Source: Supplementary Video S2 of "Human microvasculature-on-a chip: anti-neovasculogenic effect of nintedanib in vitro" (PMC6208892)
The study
The authors culture primary human umbilical vein endothelial cells (HUVECs) with normal human lung fibroblasts in fibrin gel in a 100 µm high microfluidic chip, and test how nintedanib, an inhibitor of VEGF, FGF and PDGF receptor tyrosine kinases, acts on the microvessels.

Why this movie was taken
It belongs to the experiment in which the drug (50 nM) is added on day 4 of a 7-day culture rather than on day 1, to test it on a network that already exists. The file has no caption or labels, so treatment and days covered are inferred from the text. Single panel: HUVEC membranes labelled with PKH67 (green) over a transmitted-light image; no red fibroblast label (PKH26) is visible in the two frames seen. Live imaging was every 2 h, with medium exchanged every 24 h; the movie has 66 frames. No clock or scale bar is seen in those frames.

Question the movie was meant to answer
How do the endothelial structures and the connections between them change over the culture, before and after the drug is added?

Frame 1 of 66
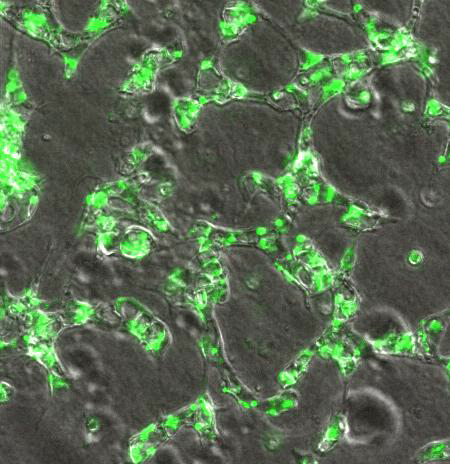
Human endothelial cells (HUVECs) are assembling into a microvessel network inside a thin fibrin gel shared with lung fibroblasts. In such co-cultures, scattered endothelial cells adhere, line up into cords, fuse with neighbouring cords and hollow out into tubes. Fibroblasts support this by secreting VEGF, FGF and other factors and by remodelling the matrix. Nintedanib blocks the VEGF, FGF and PDGF receptors, so adding it later tests whether established vessels still need those signals. Sixty-six frames at 2 h intervals span about 5.4 days, so the drug probably arrives partway through, and this frame should precede it.

The cells have already built a partial plexus: multicellular cords meet at thick nodes and enclose cell-poor islands of fibrin. Many links are still missing, because several segments end bluntly or stand alone, and a few cells remain round and single. Some cords have smooth paired walls around clear spaces, as in the bulbous segment at lower left, which suggests early lumens or vacuoles; a single plane cannot show that they are continuous or perfusable. Thin processes cross the gel from some ends, perhaps endothelial sprouts or unlabelled fibroblasts. PKH67 is patchy, probably because this membrane dye gathers in internal vesicles, so the transmitted-light outlines trace vessel walls more completely.

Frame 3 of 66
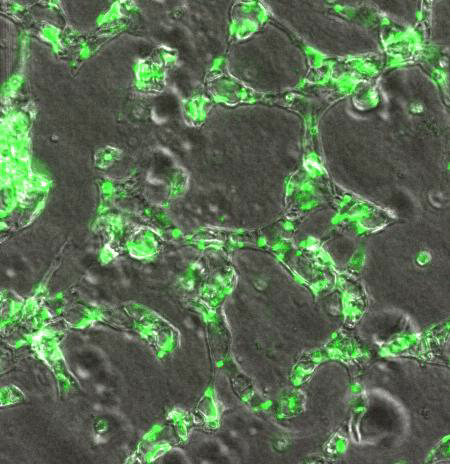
The endothelial cells are remodelling the plexus by strengthening some links and withdrawing other extensions. At the central node, a hooked side branch is drawn back into the cell mass, while the narrow bridge below it becomes a smoother, more continuous contour joining the transverse cord. That cord's free end now closely approaches the neighbouring cluster. The large aggregate's thin process toward the upper-left cord has gained PKH67-labelled material, and labelled material also advances down a thin strand at lower right. Endothelial cells are probably migrating along these tracks; actomyosin tension and cell–cell adhesion could account for the smoothing and retraction.

The left side of the central loop shows clearer paired walls around a dye-poor interior, consistent with early lumen opening, though flattening or a focus change could look similar. Unconnected cells gain less: one cluster compacts and a nearby cell rounds up apart from its neighbours.

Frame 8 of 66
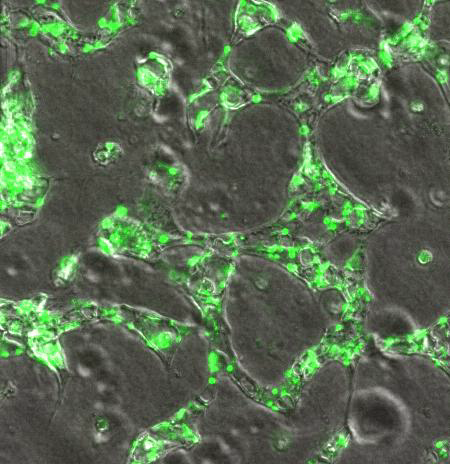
The endothelial cells are turning loose cords into closed loops while testing, losing and remaking links. Around the lower loop, the gap between the transverse cord's descending branch and the neighbouring cluster closes within 2 h, and the cells on its right join into one continuous border. The narrow bridge below the central node does not hold: by about 4 h it has parted, leaving a stub on the transverse cord, and the gap persists to about 8 h. Contact then returns within one 2 h step as a broad triangular junction with a smooth concave edge, as expected if cells re-adhere and pull on a shared contour. The blunt lower-left segment sends a pointed process to the vertical cord, apparently making contact.

Other extensions fail: the large aggregate's process toward the upper-left cord withdraws, and the lower-right strand thickens, then thins to a thread, so the labelled material noted earlier on both did not secure stable links. At the transverse cord's left end, a process extends, labelled material moves into it, and a compact body is left separate, probably a cell that migrated out and detached. Wall contrast shifts with focus, so lumen growth remains unproven.

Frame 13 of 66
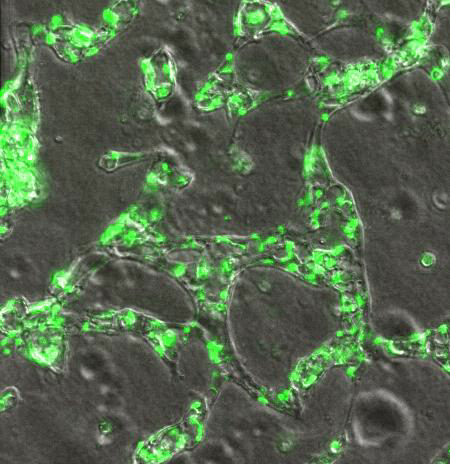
The endothelial cells are now consolidating the plexus, turning cords and gaps into broader, smooth-edged segments over about 10 h. The triangular junction gives up its outward spur first; then cells close the small gap beneath it, so one continuous margin runs from the upper neck down the right side of the lower loop. Shared adhesion under actomyosin tension would produce this taut contour. The neck stretches and narrows but holds, probably because cells shift into the junction or are pulled.

Links also spread leftward. The compact body beyond the transverse cord, which I took for a detached cell, is now a bridge: a process from the cord reaches it, and it joins the lower-left network, apparently closing another loop. The large aggregate re-extends toward the upper-left cord, apparently making contact.

Single cells explore too. One rounded cell spreads within 2 h and reaches its neighbour, while another leaves the free end of the upper cord, beside its small loop, elongates into the gel, then rounds up on a thin tether. Smoother walls alone do not show open lumens.

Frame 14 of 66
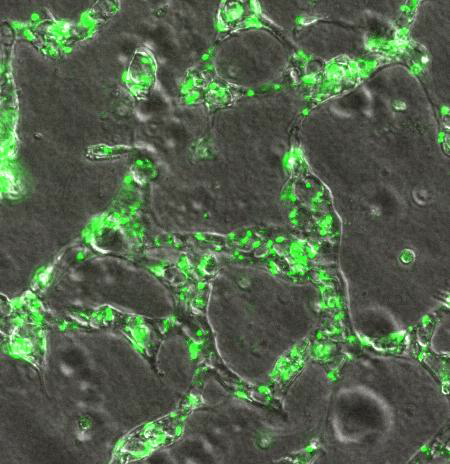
The endothelial cells are adding a side branch to the plexus and thickening new contacts within this 2 h step. At the transverse cord's left end, the rounded cells beyond it no longer stand apart: PKH67-labelled cell body now fills the space up to them, with a smooth concave edge where the column meets the cord. Cells probably crawled along the faint process already there, and tension then shaped the corner.

As the cells shift upward at the base of this branch, they uncover a round, dark spot with a bright rim. It is probably not a new vacuole or lumen: a bright arc has marked this place since the first frames, it has stayed put while the cells moved, and it resembles the other fixed, out-of-focus spots in the gel.

Below, labelled material has entered the blunt lower-left segment's thin contact with the vertical cord, making it a short neck. On the right, the lower loop's outer margin now curves unbroken into the neighbouring segment. The still isolated upper cluster rounds into a smooth oval, perhaps cyst-like.

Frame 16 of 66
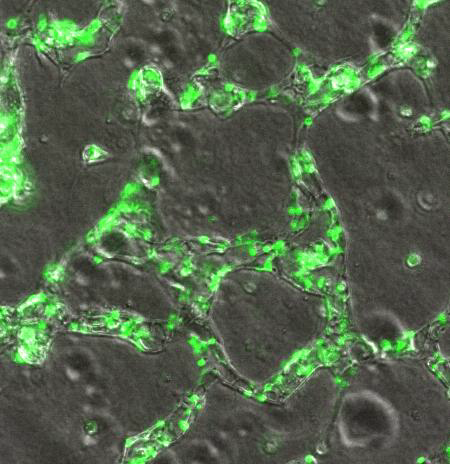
The endothelial cells are drawing strays and side processes back into the plexus, so it becomes more continuous and less spiky over these 4 h. The upper cluster I called isolated sends a bridge to the neighbouring loop within the first step, and the contact persists while its body rounds and shifts toward it. The cell hanging below that loop follows its tether back within 4 h, leaving a smooth margin. The elongated cell near the side branch instead loses its long process and rounds up alone.

Lower down, the downward spur beside the vertical cord is absorbed into a blunt, rounded edge as its segment broadens toward that cord, and the lower loop's outer tip shortens. Adhesion followed by actomyosin contraction would explain both the retention of anchored links and the loss of free processes.

Above the central junction, dyed cells now line two walls around a clearer interior, suggesting lumen widening, although cell flattening could look similar. The round spot at the branch base shows again in the same place, as expected of a fixed feature that the cells move across rather than a cavity of theirs.

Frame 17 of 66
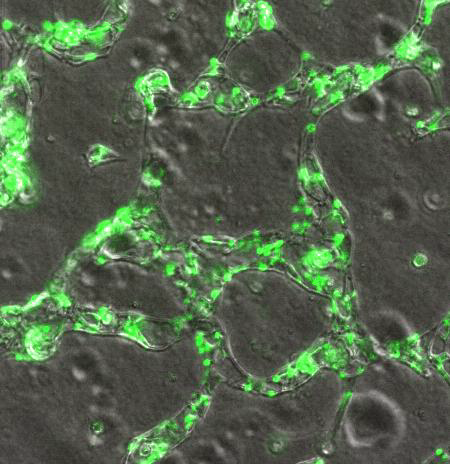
The endothelial cells are filling thin tracks with cell bodies and rounding off the plexus within this 2 h step. On the leftward bridge, the round labelled cell no longer stands out: the link is now a more even strand running into the lower-left network, probably because that cell spread along it. At the branch tip, a process now runs more distinctly up to the upper cluster, which has changed from an oval to a hooked arch with a tail along that line, so a new link may be forming. The downward thread from the lower loop thickens and gains PKH67-labelled material, while a fine new sprout leaves the upper cord.

Tension still smooths other margins, as the lower loop's angular base becomes a curve and the upper-left cluster loses its spur. Where the lower-left segment joins the vertical cord, thin walls now bound a wide, dye-poor chamber. This suggests lumen expansion in that segment, though cell flattening could look similar and no connection to another open space is shown.

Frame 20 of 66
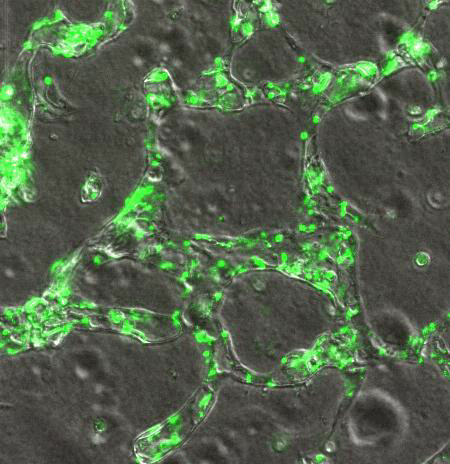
The endothelial cells are turning the probable new link into a real branch and closing another loop over these 6 h. PKH67-labelled cell bodies climb the left side branch step by step, first gathering at its neck, then spacing out along the strand to the upper cluster, whose hooked arch compacts into a dome. Collective migration along the existing process, with tension pulling its sides straight, would explain this.

The round spot at the branch base fades from view as cells move over and around it; because it keeps its place, this reports cell movement, not a collapsing lumen. The lower-left segment, by contrast, keeps paired walls around its clear chamber while its bulge evens out into a more tubular shape.

Exploration continues: the upper cord's fine sprout is gone within 2 h, whereas new processes extend beside the upper-left cord and from the central junction's outer shoulder. The process beside the cord is branched and nearly free of label, so it could belong to a sprouting endothelial cell or to a fibroblast. The isolated cell rounds up, still unattached.

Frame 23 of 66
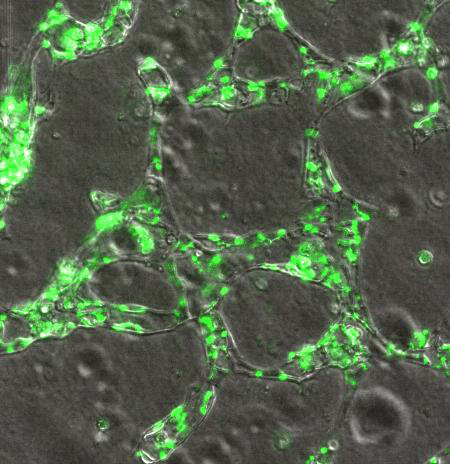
The endothelial cells recruit the last stray beside the left branch into the plexus over these 6 h. A small PKH67-labelled bud first appears on the branch's flank facing the isolated cell. A curved neck then joins the two within 2 h, and the cell ends as a pointed corner of the branch wall. Mutual probing followed by cadherin adhesion is a likely route, though a chemical cue cannot be excluded.

Below the branch, cells close in on the fibrin island between the leftward bridge and the lower-left segment: it changes from a wide half-dome to a smooth oval and loses roughly a third of its area. Contracting cell borders or broadening segments could both do this. Labelled cells also arch around the fixed round spot at the branch base, which should not be read as a lumen. The lower-left segment's blunt end tapers into the vertical cord, as expected if the joint is under tension, and its paired walls persist. The upper cluster also elongates around a clearer interior.

Free extensions fare worse: the lower loop's downward thread loses most of its label, and the process beside the upper-left cord extends, then retracts.

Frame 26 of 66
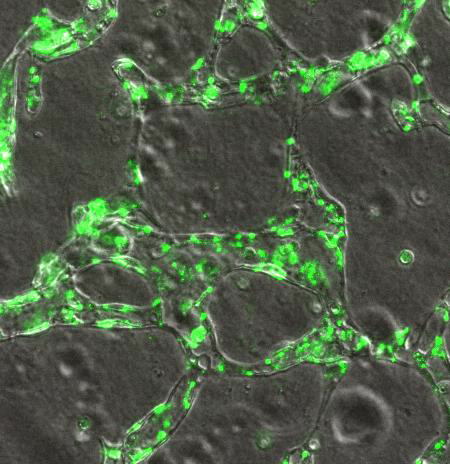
The endothelial cells are moving from building links to sorting them, broadening some over these 6 h while others starve. The upper cluster and upper cord, previously joined by a slim bridge, become one continuous segment by the last step. Meanwhile the left branch that first carried cells to that cluster thins to a thread around a single PKH67-labelled body, and the neck above the central junction narrows too. Cells probably leave the strands for thicker junctions, or tension draws the strands out.

The central junction withdraws its shoulder process into a taut curve, and the cells below the transverse cord form a broader segment. The lower-left segment's walls smooth around a wide clear interior, strengthening the case for a lumen. Labelled cells spread across the fixed spot at the branch base.

Sprouting continues: a labelled extension elongates beneath the upper-left cord, and the lower loop's downward thread persists. The field jumps at the last step, as it did 24 h earlier, which fits the daily medium exchange. The drug could have come with such an exchange, but nothing shows which one.

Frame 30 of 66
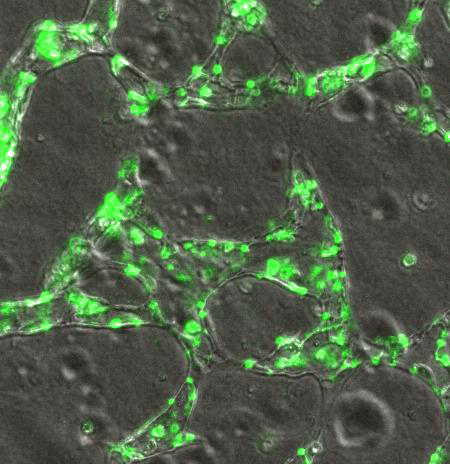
The endothelial cells are exchanging weak links for a more direct one over these 8 h. The upper cluster's blunt tip reaches the upper-left cord within the first 2 h by a thin process, then thickens into a walled corner by about 4 h, joining two parts of the plexus that had stood apart. The labelled extension beneath the upper-left cord shifts against the large aggregate's side and is drawn in over about 4-6 h, trailing a thin tail at first and leaving a smooth arch.

Both starved links now fail or nearly so. The left branch's last PKH67-labelled body sinks toward the cells below as a blunt stump; a faint line still crosses above it for about 6 h and is hardly visible at the end. Cells in the neck over the central junction also withdraw downward, leaving faint strands. Tension and emigration probably outweigh adhesion there; lost growth-factor support under nintedanib could look similar, but nothing dates its addition.

At the right end of the lower loop's floor, the inner wall lifts away and folds into the fibrin island, with PKH67-labelled cells filling part of the space between the walls. Lumen expansion or simple crowding of cells could do this.

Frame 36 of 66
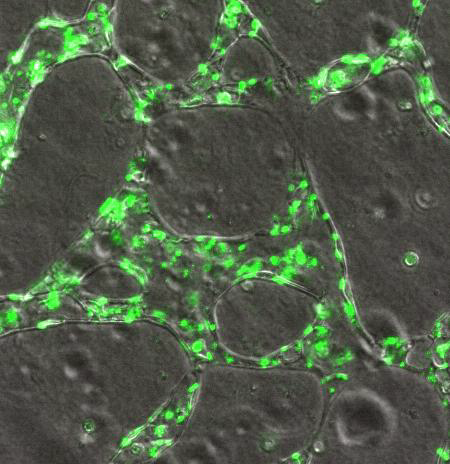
The endothelial cells are changing from clumped cords into broad, thin-walled segments over these 12 h. Along the right flank of the lower loop, cells flatten into a smooth, continuous outer wall, with PKH67-labelled bodies strung along it and a widening dye-poor band inside. This is what lumen expansion would produce, though it could also be a flat cell sheet. The beaded upper-right strand likewise becomes a wider segment with paired walls.

The left branch I described as failing is restored: a thin line again joins its stump to the upper-left corner within 2 h, and labelled bodies then gather along it from both ends, leaving a slender, beaded link by about 6-8 h. The thread may never have parted fully. Above the central junction only faint strands remain, and the upper cord's middle loses labelled cells, so recovery is selective.

The fold in the loop's floor flattens and its fibrin island rounds up, so that fold did not mark lasting lumen growth. Wall tension probably dominates there. Nothing dates the drug's arrival, but remodelling clearly continues.

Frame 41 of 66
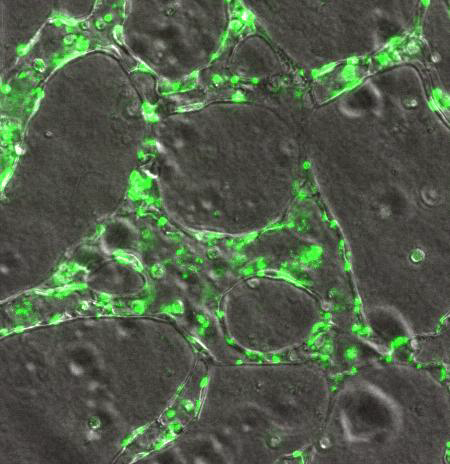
The endothelial cells now change their arrangement more than the network's plan: over these 10 h the main loops persist while cells spread along existing walls. At the top of the central junction, PKH67-labelled material goes from scattered beads to elongated strips along the margin facing the large fibrin island. Cells are probably flattening against that boundary, as in a vessel lining, with tension keeping it concave. The dye-poor interior fits a lumen, but a broad cell sheet with focus differences remains possible.

Cells also reinforce the rebuilt left branch. The mass at its base moves upward and compacts into the neck, leaving the outer flank more concave, and labelled bodies shorten the sparse stretch above. In the upper cord's depleted middle, labelled bodies reappear within about 4 h, and thin walls reach the upper-right strand, so the earlier loss was partly reversible. The neck above the central junction stays thread-like.

If nintedanib is already present, it has not caused visible network collapse here; its timing remains unknown.

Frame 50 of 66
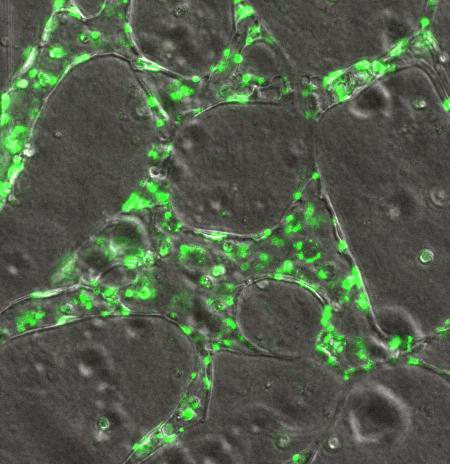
The endothelial cells keep the network's plan over these 18 h but redistribute within it, leaving weak segments for the broad junction. The lower loop's floor loses nearly all its PKH67-labelled bodies in the last 8-10 h, although label over the whole field falls only slightly, and it thins to an almost bare strand while cells gather at both ends. So cells left it; this was not general fading, and it further weakens the earlier case for a lumen there. Above the left branch's base, cells settle back toward the junction, leaving a sparse, beaded link. Below it, the small fibrin island shrinks to about half its area or less as cells and segments close in.

Inside the central junction, aggregates disperse into round bodies and puncta, and several refractile, rounded cells appear and change position. They could be loosely attached cells in a cavity, or stressed or dividing cells. One strip persists along the upper margin, but its neighbours turn beaded again, so the flattening I reported was partly temporary. On the right flank, labelled cells elongate along a still continuous wall.

Reduced growth-factor signalling could favour rounding and thinning, but ordinary remodelling could too, and the drug's timing remains unknown.

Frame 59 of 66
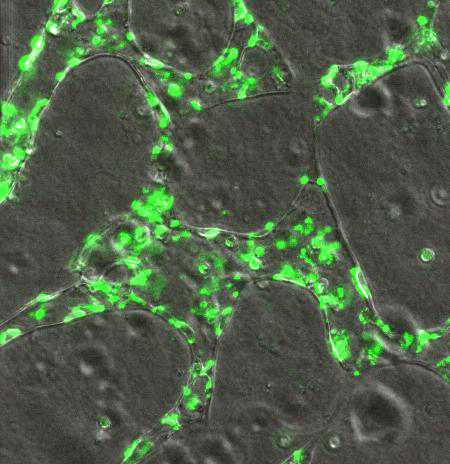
The endothelial cells now prune connections, so the plexus loses loops while its thick segments survive. The lower loop's floor, already nearly bare, gives way within a single 2 h step, between about 2 and 4 h. Its ends withdraw, the left wall straightens into the descending cord, and the round fibrin island opens into an arch. This quick change of shape suggests that the strand had been under tension and that its adhesions failed once cells left it. At about the same time, the faint link from the upper cluster to the upper-right strand parts, leaving a pointed corner and a gap, so the network plan I called persistent is now changing.

Cells also leave the top of the central junction, which opens into two thin strands around a small window, while PKH67-labelled cells gather again at the left branch's base. Labelled cells remain along the surviving walls, so this looks more like emigration and retraction than mass death. Weakened VEGF, FGF or PDGF signalling could favour such pruning, but ordinary remodelling could too, without a control or known drug timing.

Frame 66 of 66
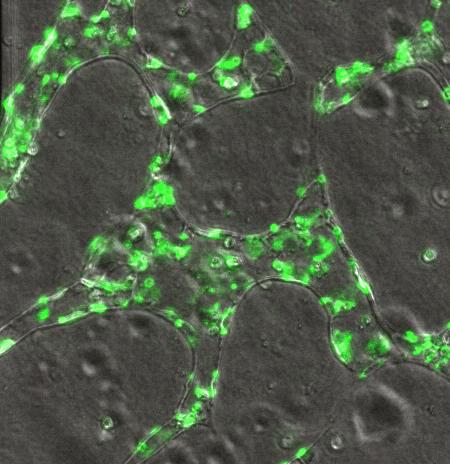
The endothelial cells now stabilise a coarser plexus over these last 14 h: no lost loop re-forms, but surviving segments hold and one weak link improves. The gap beyond the upper cluster stays open and the severed loop floor does not regrow, so those losses look like lasting pruning.

The left branch, lately a beaded link, gains two thin continuous walls between the upper-left corner and its compact basal cell mass, clearest in the last 4–6 h. Cells probably stretch along the old track, perhaps lining a narrow tube, though no open lumen is shown.

The opposite neck fares worse. Its upper strand fades to a trace, partly perhaps from focus, and the upper-right cluster's tail shortens into a blunt end. Below it, a spindle-shaped PKH67-labelled cell holds its place along the right wall, and labelled cells neither leave nor clearly refill the apex. Rounded cells still shift inside the central junction, so the interior stays mobile while the outline hardly moves.

If nintedanib was present, this established network lost links without collapsing. Without a control or known dosing time, the losses cannot be attributed to it.

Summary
HUVECs in fibrin build microvessels by migrating along thin processes, adhering on contact and pulling shared edges taut, supported in such co-cultures by fibroblast growth factors and matrix remodelling. At 0 h they formed short, blunt cords and stray clusters. A bridge below the central node broke and re-formed within the first 14 h, and by about 26 h the cords had merged into a central junction with closed loops and a leftward bridge. By 44 h cells had climbed a process to the upper cluster and drawn in a nearby stray. By 58 h a more direct corner link had formed, while the left branch thinned to the limit of visibility and the upper neck lost its cells; the branch was restored by about 66 h, the neck was not.

By 70 h many segments were broad, with paired smooth walls and dye-poor interiors that suggest lumens, though perfusion was not shown. Cells then redistributed within a mostly stable plan until about 98 h. The lower loop's floor parted between 100 and 102 h, and an upper link at about the same time. By 130 h a coarser plexus of wide, thin-walled segments and fewer loops remained.

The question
The movie answers this partly. It shows the structures clearly: separate cords (frame 1) become a connected plexus (14, 23), then broad segments (36), then a coarser network that has lost links but not collapsed (66). Connections mostly increase early and are pruned late, although losses began by frames 26–30 and some were repaired.

The before-and-after comparison cannot be made. Nothing marks drug addition, and no matched untreated time-lapse is available. If imaging ended on day 7, day 4 would fall near frame 30. Field jumps at frames 14 and 26, 24 h apart, fit the daily medium exchange; if the drug came with one, frames 26 or 38 are candidates, but this is a guess. The labelled area falls gradually, from about 11% to 7.5% of the field, with no step at either. The late pruning is compatible with nintedanib or with normal maturation.

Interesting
1. Cells left links before the links broke: the loop floor lost about nine tenths of its PKH67-labelled area between frames 45 and 50, while the whole field lost about 6%, and it parted at 51–52. In developing mouse retina and zebrafish, vessels likewise regress mainly by cells migrating out, and few regressing segments in the retina contain dying cells [PMC4401640]; differences in flow, proposed to drive it there, are not shown here. The sequence is clear in this movie, the cause is not. Nuclear tracking with a death reporter, plus myosin inhibition or laser cutting to measure tension, would test it.

2. Small fibrin islands rounded and shrank. The left one fell to very roughly a third of its area between frames 23 and 50, and a small remnant still seems visible at the end; the lower loop's island lost nearly half its area between frames 13 and 43, before its floor broke. In the perfused chick membrane, capillaries coalesce as the tissue islands between them disappear [PMC8669669]. Here neighbouring segments may fuse by squeezing out or digesting fibrin. I am fairly sure of the shrinkage, less of the mechanism. Fluorescent fibrin, confocal stacks and protease inhibitors would test it.

3. The left branch recovered where it had nearly failed, within about 8 h. A faint line was visible until frame 29 and again from frame 31, so a surviving thread is the simplest guide; a leftover matrix track is the alternative. In the mouse cornea, regrowth after angiogenesis inhibition favoured new sprouts over abandoned vessels [PMC6863948]. Membrane imaging at higher resolution, collagen IV and laminin staining, and cutting the branch with or without destroying the track would separate these.

